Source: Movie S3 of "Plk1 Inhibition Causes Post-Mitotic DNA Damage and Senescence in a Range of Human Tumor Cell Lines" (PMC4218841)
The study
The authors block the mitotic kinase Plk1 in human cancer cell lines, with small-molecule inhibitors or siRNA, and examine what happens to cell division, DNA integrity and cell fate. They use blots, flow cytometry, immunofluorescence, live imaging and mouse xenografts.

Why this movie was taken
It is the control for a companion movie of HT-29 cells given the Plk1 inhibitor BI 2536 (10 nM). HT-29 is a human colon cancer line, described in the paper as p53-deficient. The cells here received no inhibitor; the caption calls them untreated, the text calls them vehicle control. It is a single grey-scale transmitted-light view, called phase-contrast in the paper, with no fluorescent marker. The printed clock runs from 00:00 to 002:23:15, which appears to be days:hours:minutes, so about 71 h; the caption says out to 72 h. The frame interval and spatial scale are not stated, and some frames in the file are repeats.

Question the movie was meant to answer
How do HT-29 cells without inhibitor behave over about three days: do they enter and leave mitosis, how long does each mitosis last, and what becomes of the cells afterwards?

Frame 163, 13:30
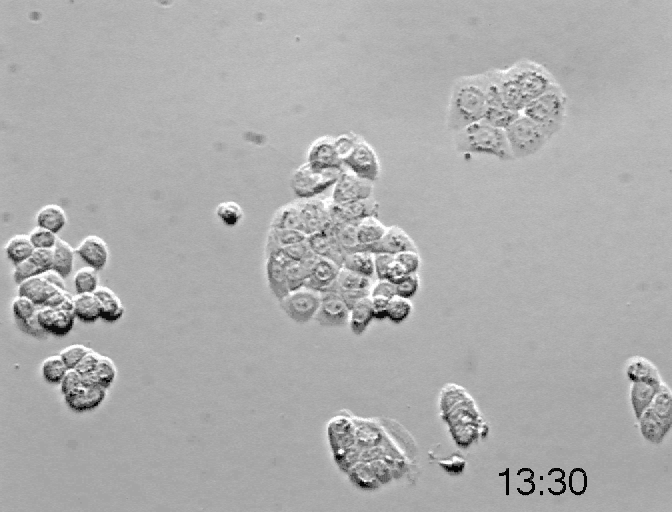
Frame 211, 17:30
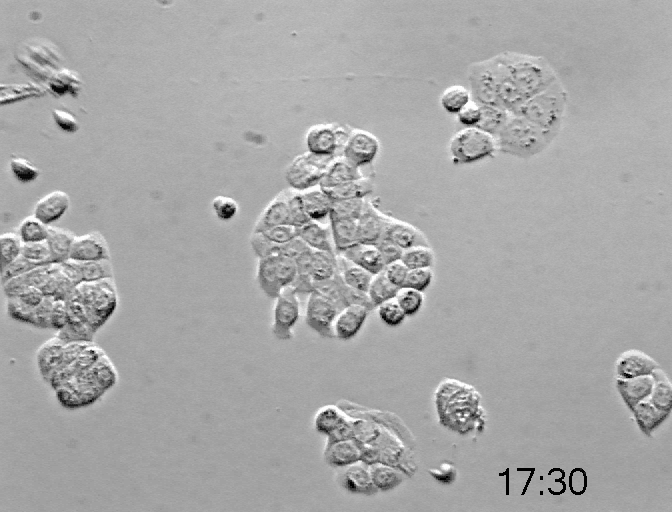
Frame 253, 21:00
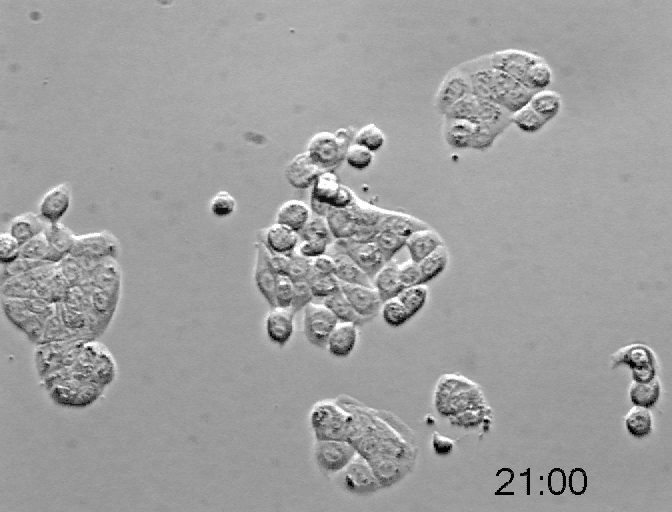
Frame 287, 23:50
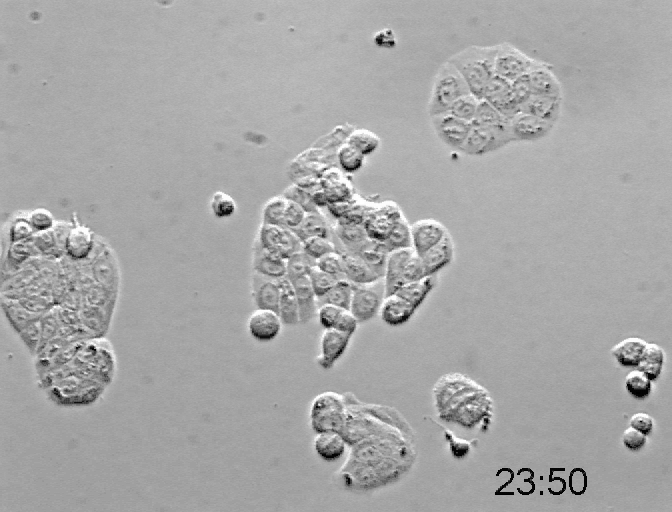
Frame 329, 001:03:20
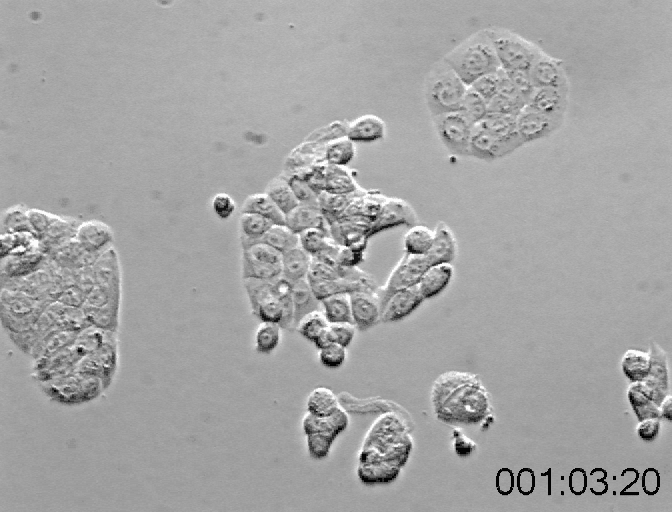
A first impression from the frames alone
The left island alternates between loosened and cohesive states at about 18 h spacing. Seen: the island is visibly loose and full of plump or round cells around 10:00-14:00, again around 001:04:25-001:08:30, and again around 001:22:40-002:04:45. Between these it is a smooth cohesive sheet (about 20:00-001:02:00, 001:14:40-001:19:00 and 002:09:35-002:13:00). Balls and roughening return by about 002:20:25-002:23:15. The notes treat each loosening separately. Inference: the spacing is close to a plausible cell-cycle time, so partly synchronous cohorts may make the whole island soften and recohere once per generation. Tissue-scale cohesion would then follow lineage timing. Three to four episodes in one island cannot establish periodicity.

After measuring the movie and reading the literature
Cancer cell islands loosen with each division wave
In a control movie, 2 of 3 measured islands of HT-29 colon cancer cells repeatedly loosen and flatten again about every 18-20 hours, out of step with each other, as bouts of cell division pass through them and the daughters slowly spread again.

What could not be shown comes first. Lineages were not tracked, the founding of the islands was not filmed, and synchrony was not tested formally against random division times. No second untreated HT-29 movie exists, so everything rests on one field.

Untreated HT-29 cells grow as compact islands. The first reader noticed that the left island seems to fall apart and heal about every 18 h. It does, in three complete phases and one cut short: texture rises near 13, 31 and 50-52 h and again at the end, and its autocorrelation peaks at 18.5 h, above all 3000 random surrogates. Frames show cells rounding and dividing, then daughters staying plump for hours before flattening.

The upper-right island can be counted. Its four cells divide at 1.7-9.8 h, eight divisions follow at 17-29 h, and 13 of 16 expected at 35-48 h. Texture rises near 4, 20, 40 and 60 h and follows the division rate by about an hour, r=0.77. That correlation is partly built in, since mitotic cells look rough. Periodicity from texture is borderline here (p=0.048 by one statistic, 0.13 by another), and generations spread over 8-13 h. The tightest cohort is a satellite in which four of four cells divide within about 80 min; it was picked after viewing and spreads out by its next round. The large central island shows no cycle (p=0.84, imperfect mask). So the claim covers two of three islands.

Those two are nearly in antiphase (r=-0.47), which speaks strongly against medium, temperature, focus or lamp changes.

With BI 2536, HT-29 islands loosen as cells enter mitosis and stay as clusters of balls. This is consistent with re-cohesion needing mitotic exit. The HCT116 control shows no clear cycle, but only a whole-field measure was made, and that also misses the cycle in the main movie.

That divisions drive the loosening is well supported. That inherited, clonal synchrony times them is plausible but untested, as is any fall in cell-cell adhesion. One event hints at neighbours retracting: the upper-right island lost about 30% of its area when two of four cells had divided.

The source paper uses the movie only as a control; the text and figures opened report none of this. Colony synchrony (PMC13473582) and cohesion loss through synchronous rounding in zebrafish (PMC8055543) are known. The combination in carcinoma islands was not found in ten searches: a modest new case of known biology.

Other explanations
1. Chance clustering of divisions in few founder cells, without inherited synchrony: about 20%. For: 4 founders spanning 8.1 of about 18 h would be unremarkable for random phases; few cycles; 1 of 3 islands null; upper-right p=0.048 and 0.13. Against: 4 of 4 satellite cells divide within 80 min; successive waves keep gaps between them. Even if true, divisions would still drive the loosening.
2. Active coupling between neighbours makes the synchrony: about 10%; cannot be separated from inheritance here.
3. Contract-and-spread cycle independent of division: about 6%. For: islands stay retracted for hours with few mitoses. Against: loosening starts with counted roundings and contrast follows them.
4. Shared disturbance (medium, temperature, focus, lamp): about 2%. Against: left and upper-right islands near antiphase in one field (r=-0.47); noise flat at 0.9-1.15.
5. Circadian gating: about 2%. For: proposed for HCT116 lineages (PMC6299096). Against a common clock: islands out of phase, spacing 18-20 h.

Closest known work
Nearest: PMC13473582 (passages opened): 32 human marrow stromal colonies divide with high synchrony in early generations, more than a non-interacting model allows. Same: division waves within a colony that fade. Differs: cell type, true lineage tracing; no island cohesion in the passages read.
PMC8055543 (passages opened): zebrafish blastoderm loses cell contacts and rigidity through meta-synchronous mitotic rounding. Same: tissue cohesion follows synchronous division. Differs: embryo, short cycles, measured mechanics.
PMC7018508 (passages opened): cycle lengths correlated to second cousins in neuroblastoma and ES cells; no cohesion.
PMC6299096 (passages opened): HCT116 sister correlation 0.73, cousin 0.34; no island effect.
PMC13624361 (passages opened): tentative synchronisation in untreated MDA-MB-468.
PMC5505699 (passages opened): mitotic de-adhesion and rounding; Rap1 in post-mitotic spreading.
Seen in search only: PMC4696517, PMC10978805.
Left as new: only the combination, repeated loosening of carcinoma islands once per generation, out of phase between 2 islands.

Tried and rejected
First segmentation script returned nothing; replaced by a check. Against the reading: central island no cycle (p=0.84; mask clipped by fixed borders, includes merged neighbours); upper-right peak-minus-trough p=0.13; its texture trough comes at a 7 h lag rather than 9 h; whole-field roughness shows no cycle in the main movie (r=-0.21 at 18 h, -0.37 at 20 h), S4 or S1, expected if islands are out of phase, but it leaves S1 and S4 untested at island level. The 16 h blip in the upper-right trace and the 9236 px area at 5.7 h are debris or mask errors. Division counts were by one viewer and not blinded.

